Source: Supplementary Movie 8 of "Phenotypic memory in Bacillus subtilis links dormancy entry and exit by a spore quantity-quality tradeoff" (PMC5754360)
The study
The authors follow single bacteria on agarose pads through starvation, spore formation and a later nutrient addition, and ask whether a cell's history before sporulation is related to how its spore responds to nutrients.

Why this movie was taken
It tests a change in sporulation signalling. A strain expressing RapA, a phosphatase that inhibits the sporulation phosphorelay, from an IPTG-inducible promoter (labelled RapA; probably BIB1330) is grown on the same pad as a wild-type reporter strain (labelled WT; probably BIB1126). Bright-field is grey; red is mCherry from the rapA promoter in the WT reporter strain. One field holds one RapA and two WT microcolonies. Cells are starved on sporulation medium; L-alanine is then added on top of the pad, by the general protocol after about 90 h of starvation. Usual frame interval 20 min; printed clock runs from 7 h to about 115 h. Scale bar 10 µm. The exact IPTG dose for this movie is not stated.

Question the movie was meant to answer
Do RapA-induced and WT microcolonies differ in growth, in when and how many spores form, and in how the spores respond to L-alanine?

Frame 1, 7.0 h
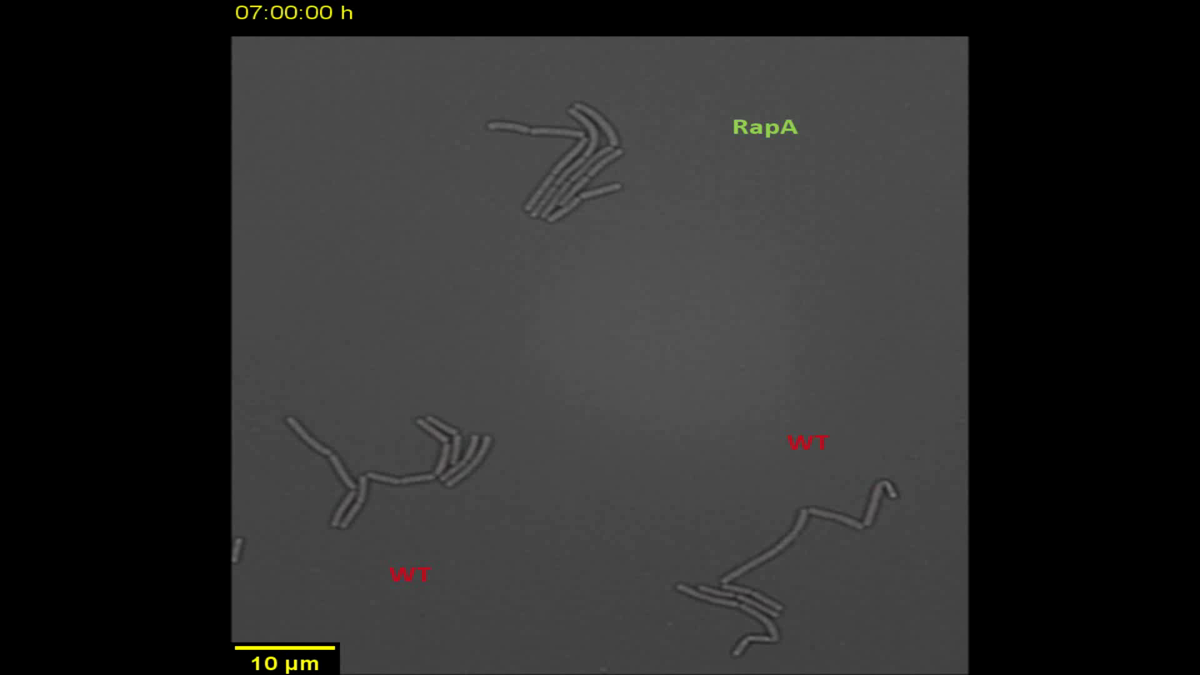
These are *Bacillus subtilis* cells still in vegetative growth. Each founder has built a microcolony of roughly a dozen rods, and many sisters remain joined end to end in chains that buckle and fold side by side as they lengthen on the pad. No cell contains a bright, refractile forespore, so no spore has matured, though earlier commitment would not show in bright-field.

As nutrients run out, sensor kinases pass phosphate through Spo0F and Spo0B to Spo0A. Enough Spo0A~P triggers asymmetric division; the mother cell then engulfs the forespore, coats it and finally lyses. RapA strips phosphate from Spo0F~P, so inducing it should slow the build-up of Spo0A~P and probably delay sporulation, giving cells longer to grow. In dormant spores, L-alanine is known to act through the GerA receptor, releasing dipicolinic acid and letting the core rehydrate. The later nutrient addition therefore tests whether spores formed after different histories revive differently.

The RapA microcolony covers only slightly more area than either WT one, so any effect of RapA on growth is not yet evident. A few WT cells carry a barely detectable trace of mCherry, so output from the rapA promoter is only starting to accumulate; this reporter reads promoter activity, not RapA's phosphatase activity.

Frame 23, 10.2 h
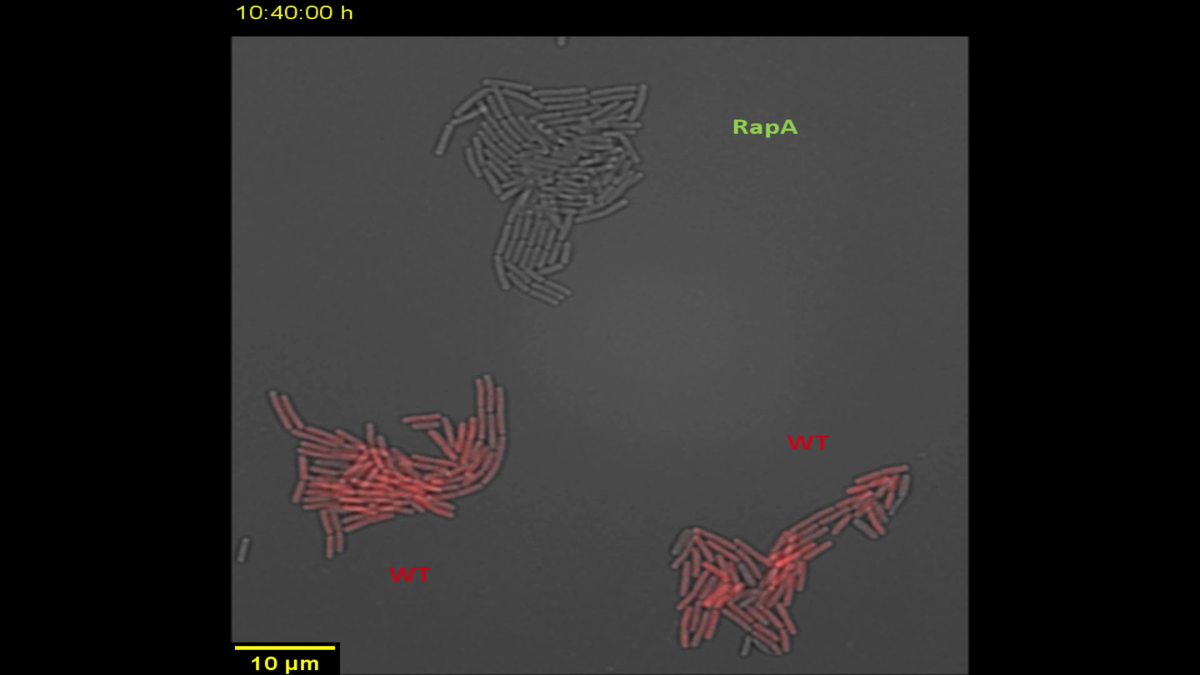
By the printed 10:40 h, both strains are still growing, and each microcolony has gone from about a dozen rods to many tens. Its covered area has risen about 3.5- to 4-fold in 3 h 40 min, or just under two doublings of biomass, while the rods have become shorter and more numerous; nutrients still support division. The RapA microcolony is now roughly a third larger than either WT one, but it started somewhat larger and has grown only marginally faster, so no clear growth-rate advantage has emerged. No cell yet holds a refractile forespore.

WT cells have meanwhile switched on the rapA promoter: mCherry becomes faintly visible in some rods from about 07:40 h, in most by 08:20 h, and then climbs steadily. In other work, ComA~P, part of the quorum-sensing response, activates this promoter, so rising density is a plausible trigger. Induction is uneven. A few cells in both WT microcolonies stay dim beside bright neighbours, probably reflecting cell-to-cell or lineage differences in activation; the brightest central patches may partly be stacked cells. WT cells probably now make some RapA of their own, restraining Spo0A~P. The dark RapA strain probably lacks the reporter, so its darkness says nothing about RapA levels.

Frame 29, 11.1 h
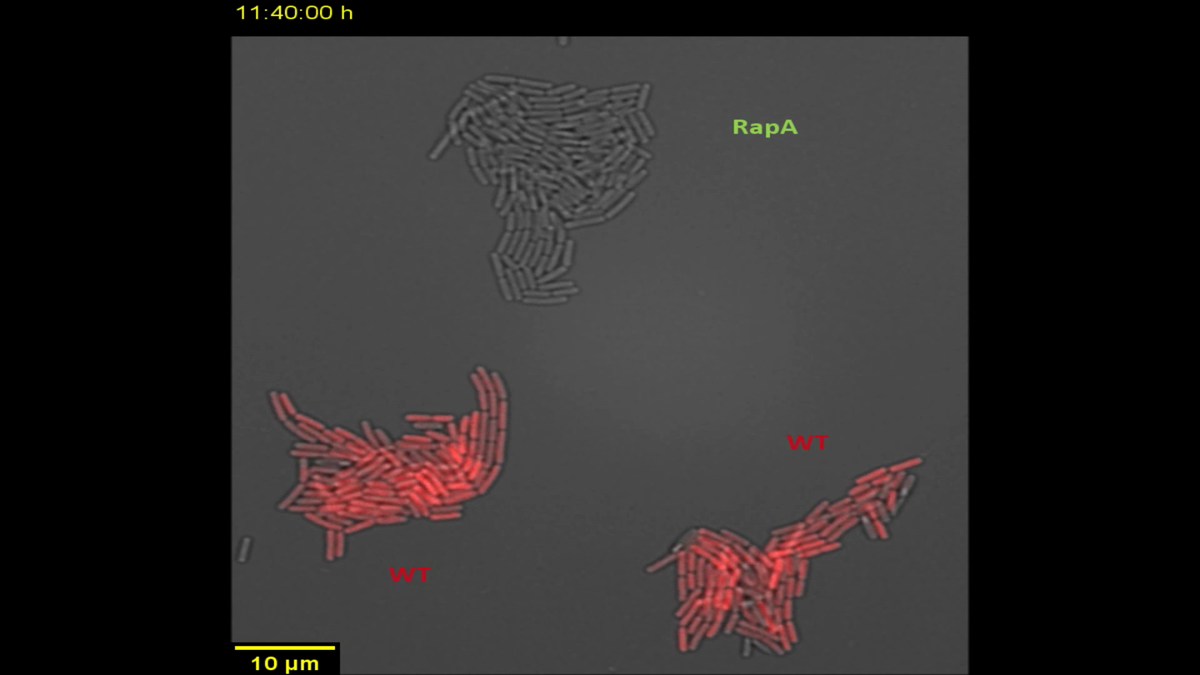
The WT cells are probably entering starvation split into two states. Most are still raising rapA promoter output, and mCherry climbs through the whole hour. A minority stay dim, and in the WT microcolony with the long arm, a few of these dim cells now contain small bright bodies, visible from about 11:20 h and clearest by the printed 11:40 h; a fainter one appears in a dim cell of the other WT microcolony. These are probably the first forespores turning refractile, though they need to persist to be sure. If so, these cells committed hours ago, consistent with little RapA having let Spo0A~P build up early. Alternatively, early commitment itself may have held the promoter low.

Some dim cells lie directly against bright neighbours, so local density alone cannot explain the split.

Growth appears to be slowing in both strains: each microcolony gains only a little over a tenth in area during this hour, least in the last 20 minutes. The RapA cells show no clear refractile bodies, as expected if induced RapA delays sporulation.

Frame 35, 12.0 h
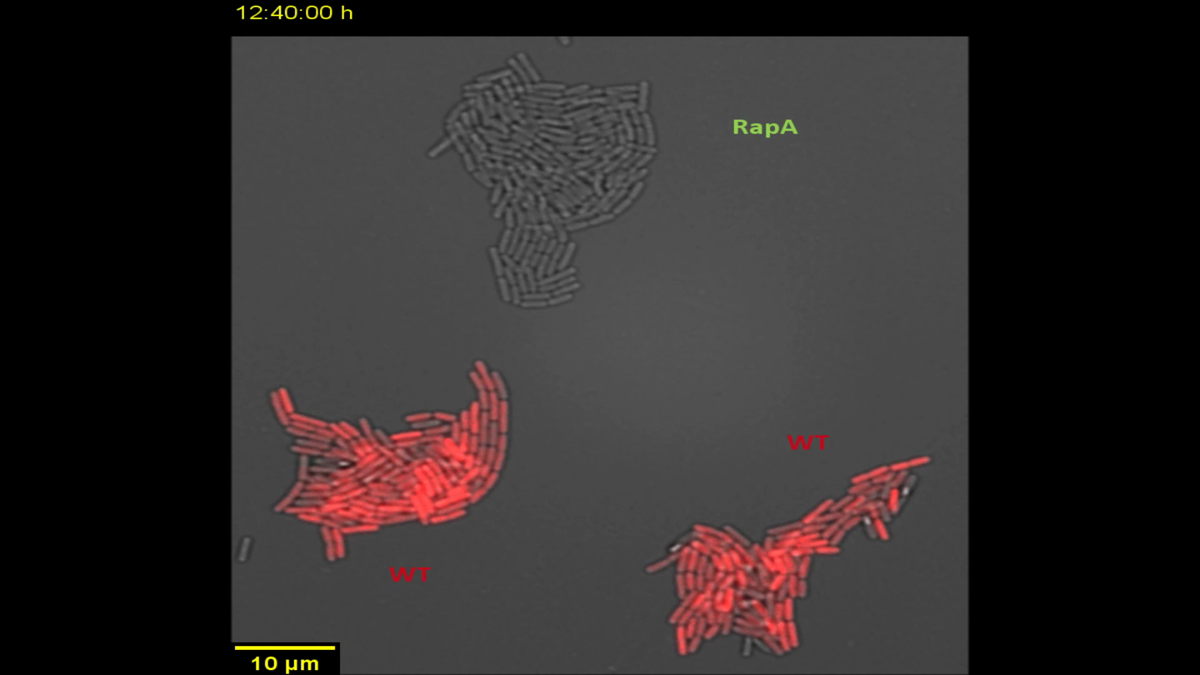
The earliest WT sporulators are now maturing their forespores. The bright bodies I called tentatively have stayed in place and become more refractile, as expected when the cortex forms and the core takes up dipicolinic acid and loses water. In the long-armed WT microcolony they sit in low-mCherry cells along the arm and at the edge of the main body. The other WT microcolony now has a clear one too, also among dim cells, so this link spans both lineages. It fits low RapA permitting early Spo0A~P build-up, but does not show that low promoter activity came first.

Most other WT cells keep accumulating mCherry while the dim minority stays behind, so the split widens, even between neighbours within a chain.

Slow growth continues in both strains. In the RapA microcolony, cells at one edge buckle outward between 12:00 and 12:20 h, probably from growth pressure in the packed layer. The RapA cells still lack refractile forespores, consistent with a delay.

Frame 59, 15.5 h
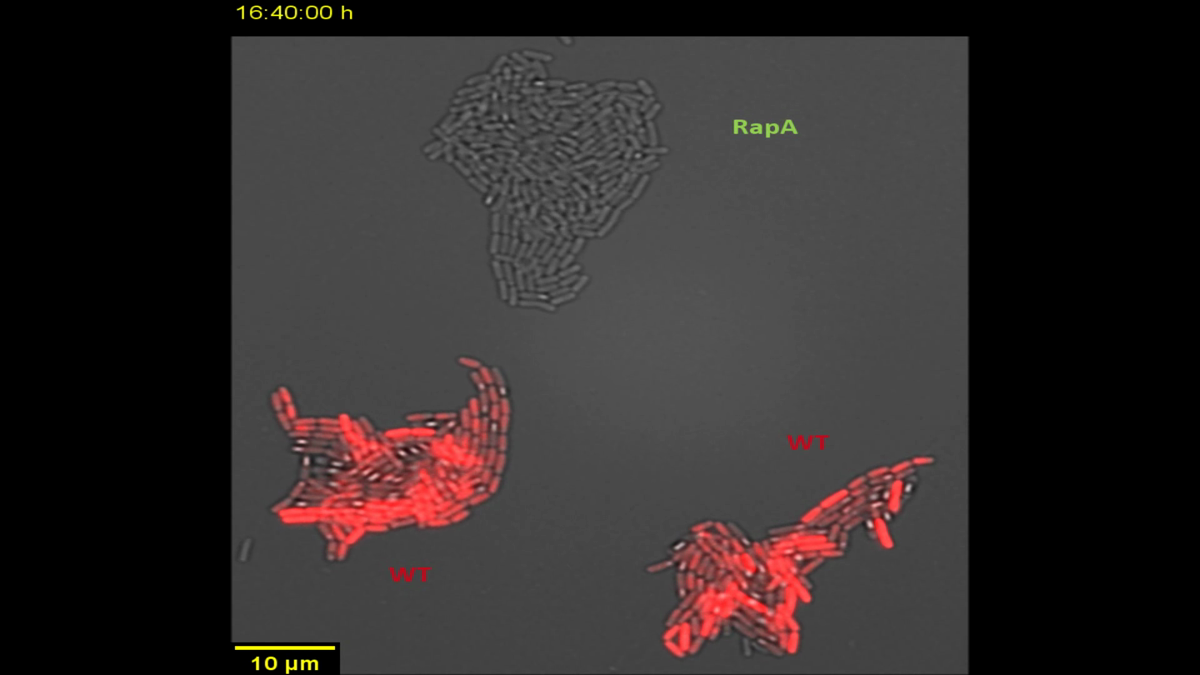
The WT microcolonies now enter their main wave of spore maturation. In the less elongated one, new refractile forespores appear from about 13:20 h, become numerous across the centre and left flank by 14:40 h, then brighten in place. They arise mainly in low- to intermediate-mCherry cells, so the link I drew to the dimmest cells is a tendency, not a strict rule. Several of these cells also dim, perhaps because late mother cells stop making or degrade the reporter, while neighbours along the lower edge brighten and mostly lack forespores. This fits high RapA output holding Spo0A~P below the commitment threshold, though these cells may simply be later.

The RapA cells show their first few clear refractile bodies only between about 15:40 and 16:40 h, roughly four hours after the WT. Induced RapA therefore probably delays the phosphorelay rather than blocking it. Growth now separates the strains: the WT microcolonies have almost stopped enlarging, whereas the RapA microcolony gains another 10-20% in area as its rods become shorter and more numerous. RapA cells that have not committed are probably still growing slowly and dividing.

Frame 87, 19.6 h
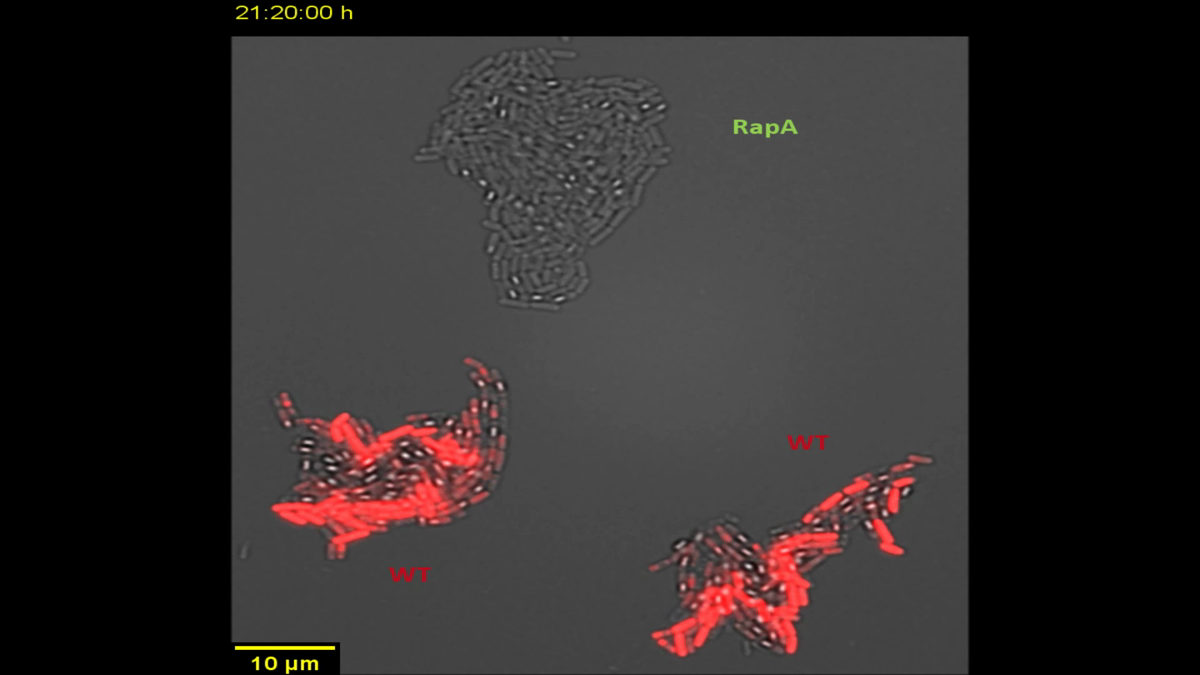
The WT microcolonies are now completing their main wave of sporulation. Many more cells hold bright, dark-rimmed forespores, including intermediate-mCherry cells along both arms that lacked them earlier. These sporulating cells lose mCherry, most visibly across the upper flank of the long-armed microcolony by 19:00 h, so a dim cell now may simply be a late mother cell rather than one that always had low rapA promoter output.

The highest-mCherry cells stay bright and mostly show no forespore, though their saturated signal could hide one. Some still grow slowly: the bright rod beside the long arm lengthens and seems to divide by 21:20 h. This supports high RapA output holding cells below commitment, perhaps fed by nutrients released from lysing neighbours, although I cannot see lysis clearly.

The RapA cells are following late. Refractile forespores rise from a few to a few dozen, scattered across the microcolony and clearest from about 19:00 h onward. Most RapA cells still have none, which strengthens the case for delay over block.

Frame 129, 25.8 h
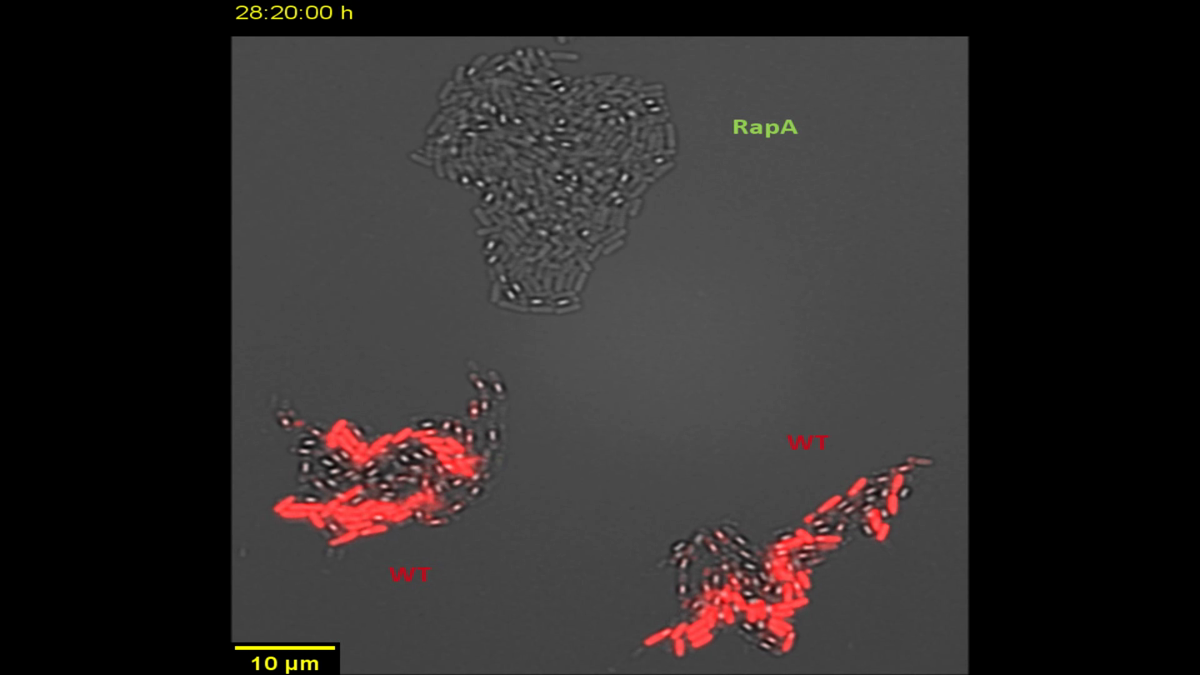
Many WT mother cells are now probably lysing and leaving their spores behind. Along the outer edge and curved arm of the less elongated WT microcolony, intermediate-mCherry cells lose their signal, mostly by about 25:00 h. Their outlines then fade to pale ghosts while the refractile bodies stay in place. Leakage at lysis therefore probably explains much of the dimming I attributed to stopped synthesis or degradation. Some spores keep a faint mCherry spot, perhaps protein enclosed when the forespore formed.

This loss of intermediates leaves two sharply separated WT groups: dark, spore-filled patches and very bright rods. Some of those rods still divide: the pair beside the long arm becomes a chain of three by about 23:20 h. Its outermost cell then fades at about 25:40 h without leaving a spore, so it probably died. A few pale bodies show through the bright signal elsewhere, so many of these cells may simply sporulate late; saturation hides how many.

The RapA cells roughly double their refractile forespores to several dozen, but most cells still lack them. Their microcolony keeps expanding by about a tenth, with shorter, more numerous rods, while the WT patches shrink. Delayed RapA cells are therefore probably still growing and dividing slowly under starvation.

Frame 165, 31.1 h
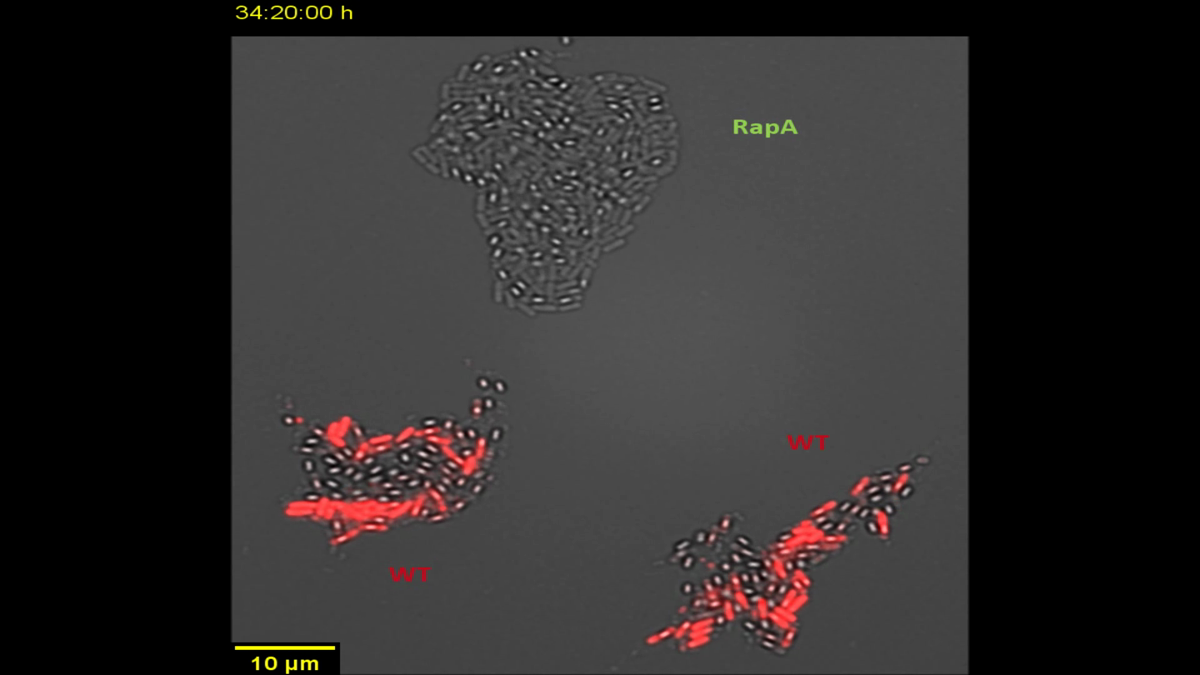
The WT microcolonies are turning into beds of free spores: mother-cell ghosts keep fading around refractile spores that stay put, now separated by gaps. mCherry-bright cells also keep dropping out, gradually rather than in one burst. In the less elongated microcolony, the right part of the upper band thins to single rods, and pale, faintly mCherry-marked spores emerge at the inner end of the lower band. The lower body of the long-armed one changes similarly. Some high-rapA cells were therefore late sporulators. Spores from these cells probably carry mCherry made before or during sporulation, a trace of promoter history. The remaining bright rods look slimmer and mostly spore-free, consistent with starvation shrinkage.

RapA cells continue their slow sporulation, with refractile forespores now clearly more numerous across the microcolony, and the microcolony has stopped expanding. Most forespores still sit inside intact mother cells, though at the top edge one rod fades and a spore nearby looks free, probably early lysis. Release thus lags too, as expected from delayed commitment.

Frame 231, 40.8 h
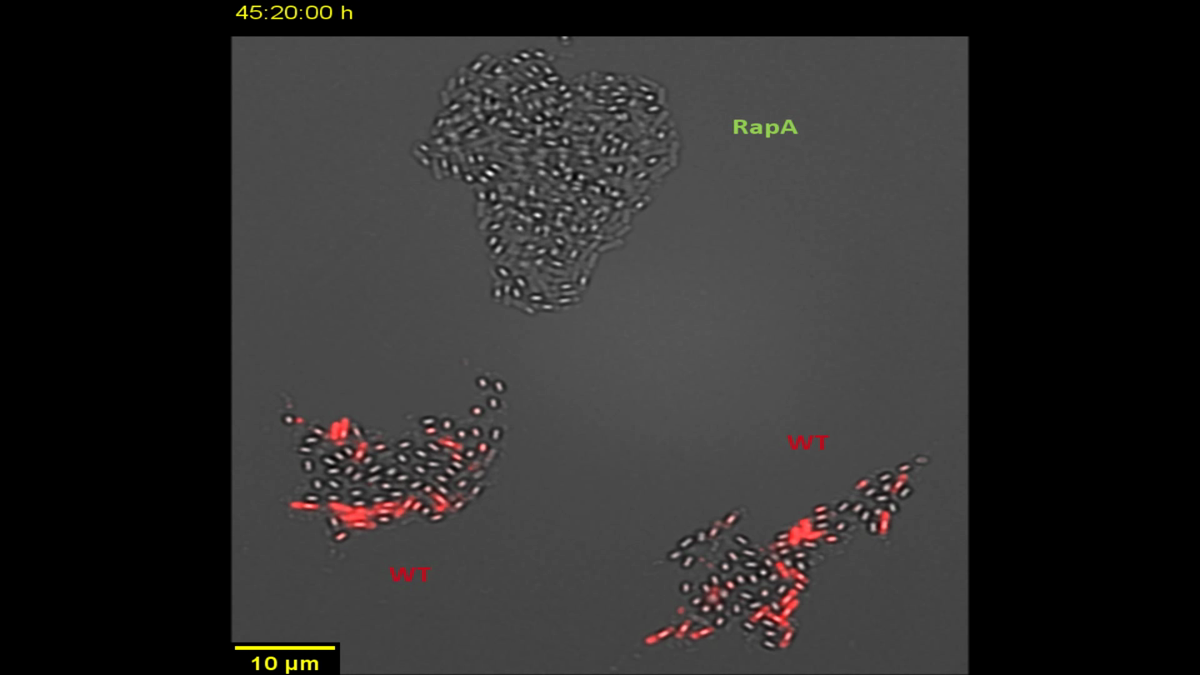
The remaining high-rapA WT cells are still leaving the vegetative state, by two apparent routes. Some end as spores: along the upper band of the less elongated microcolony, rods give way to refractile spores, several carrying mCherry. Between 43:40 and 45:20 h the rod jutting below the lower band fades, leaving one such spore, the clearest sign yet that high-rapA cells can sporulate late. Others vanish with little visible left behind, including a rod at the outer end of the lower band by 38:00 h and several at the lower tip of the long-armed microcolony. These probably lysed without sporulating, perhaps by autolysis under starvation.

RapA cells continue sporulating steadily, and refractile spores now crowd most of their microcolony, so delay clearly outweighs block. Mother cells are fading at its lower tip and left side, probably beginning release, while rods on the right flank still lack forespores. Most WT spores are already free, so the RapA lag persists. Their longer wait under starvation could leave these spores with different reserves, which L-alanine may later reveal.

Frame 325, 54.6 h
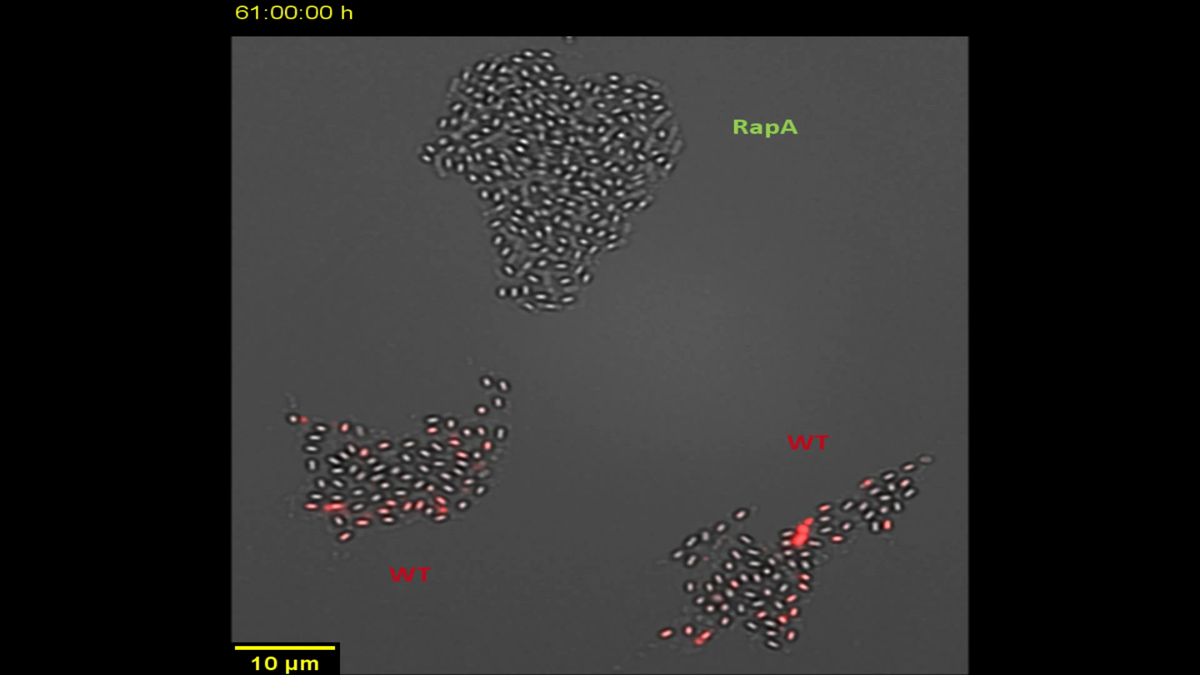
The last high-rapA WT cells are now mostly finishing as spores, so late sporulation, more than death, turns out to be the main fate of this group. Along the lower band of the less elongated microcolony, most bright rods give way between 45:20 and 55:40 h to separate refractile spores that retain mCherry. The flank of the long-armed microcolony does the same. The most strongly marked spores lie where rods persisted longest, linking high promoter output, late sporulation and inherited protein. Only a few bright cells remain, chiefly a cluster at the base of the long arm, where overlap hides any forespores.

RapA mother cells are meanwhile lysing widely: rod outlines fade from 48:00 h onward, leaving closely spaced, mostly free spores by 61:00 h, though some pale rods persist on the right flank. This microcolony now holds clearly more spores than either WT one. Delayed commitment probably allowed extra divisions first, although founder number could also contribute. No spores appear to be reviving en masse, as expected before L-alanine.

